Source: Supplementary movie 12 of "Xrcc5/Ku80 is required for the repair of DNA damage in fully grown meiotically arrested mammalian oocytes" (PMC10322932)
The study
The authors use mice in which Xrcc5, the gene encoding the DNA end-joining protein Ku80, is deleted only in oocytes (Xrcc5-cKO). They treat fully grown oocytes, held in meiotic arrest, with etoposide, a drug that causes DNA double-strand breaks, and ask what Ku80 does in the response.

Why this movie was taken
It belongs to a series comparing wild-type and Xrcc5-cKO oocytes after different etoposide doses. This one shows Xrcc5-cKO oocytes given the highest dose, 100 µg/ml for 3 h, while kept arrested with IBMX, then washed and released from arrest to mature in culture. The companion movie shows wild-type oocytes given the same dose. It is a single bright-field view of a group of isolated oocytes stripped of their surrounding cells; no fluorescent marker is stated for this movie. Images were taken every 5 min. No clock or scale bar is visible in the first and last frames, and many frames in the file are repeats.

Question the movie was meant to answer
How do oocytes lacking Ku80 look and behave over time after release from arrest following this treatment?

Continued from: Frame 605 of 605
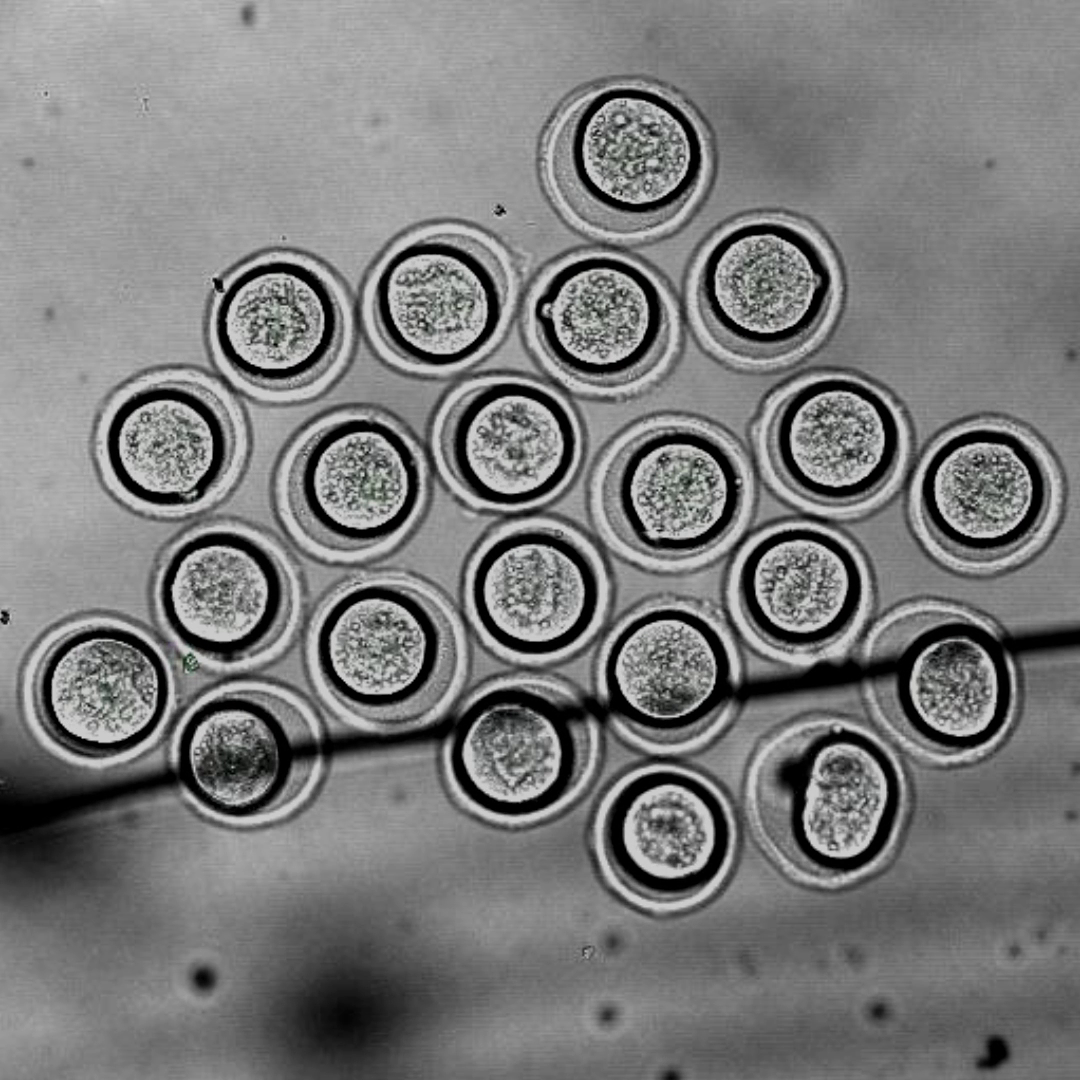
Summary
These Ku80-deficient mouse oocytes resumed meiosis after heavy etoposide but did not visibly complete the first division. All 22 were intact at frame 1, nearly all with a germinal vesicle. About ten had lost it by frame 33 and all scorable cells by frame 85, as expected once cAMP falls and CDK1–cyclin B activates.

They then stayed undivided. Protrusions appeared first on two deformed oocytes and as a small bump on a third (frames 105–183), then on about six more by frame 261. From frame 331 most shrank, though some persisted or returned. Actomyosin repair probably explains the retraction. By frame 605 most cells were round, none had lysed, and none had a normal-sized polar body. In the last distinct image (from frame 591) the once-angular oocyte caved in on about the flank indented near frame 261, so recurrent cortical failure is likelier than a cleavage furrow.

The file holds only about 59 distinct images: just under 5 h at the stated 5 min. Nuclear breakdown took about an hour in most untreated oocytes but finished here within nine images, so a real spacing near 15 min, about 14.5 h in all, is my inference.

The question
Partly answered. Oocytes lacking Ku80 lost their germinal vesicles with staggered timing (frames 1–85), then showed no normal-sized polar body to the end (frame 605). Many budded transiently, most clearly around frame 261. The dose therefore neither held them at prophase nor caused widespread lysis.

Whether division was blocked or only not yet due depends on the clock. Untreated oocytes of both genotypes in this series began extruding polar bodies after about 10 h, and most had one by about 13 h. If this movie lasts about 14.5 h, meiosis I arrest is likely; at 5 h, no polar body would be expected. Arrest fits two other findings: knockouts given 50 µg/ml made no visible polar body in about 13 h, and in other work 100 µg/ml etoposide for 1 h left fewer than 20% of oocytes extruding one, through the spindle checkpoint [PMC4667640].

Wild-type oocytes given the same dose also made no polar body, so the failure does not require Ku80 loss. Two of those 16 still had a germinal vesicle at the end, against none of the scorable knockouts, too few to show that Ku80 affects entry.

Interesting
1. Budding came as a wave, peaking near frame 261 among the frames reviewed. The wild-type companion showed angular cells but no comparable wave in the frames I viewed. Ku80 loss could contribute, but here the medium's edge swept across several cells. I am confident of the wave, not its cause. Repeating both genotypes in one dish, away from any edge, with actin, myosin and chromosome labels would separate these.

2. The buds are not classic blebs, which expand within seconds and retract in a minute or two [PMC4632591]; the double-budded oocyte kept one bud through most of the second half of the movie, and the other returned at about the same place (frames 241–531). Lasting local actin defects could explain this; moderate confidence, because rotation is hard to exclude. Tracking cortical actin against zona landmarks would test it.

3. Granules formed a central ring or slit in the right-half oocyte, clear at frames 349–455 and still without cortical movement at 507. Similar rings occur in untreated oocytes before polar body extrusion, so the ring is probably normal meiosis I organisation; what may be abnormal is its failure to move outward. Live tubulin, chromosome and mitochondrial labels in z-stacks would test this.

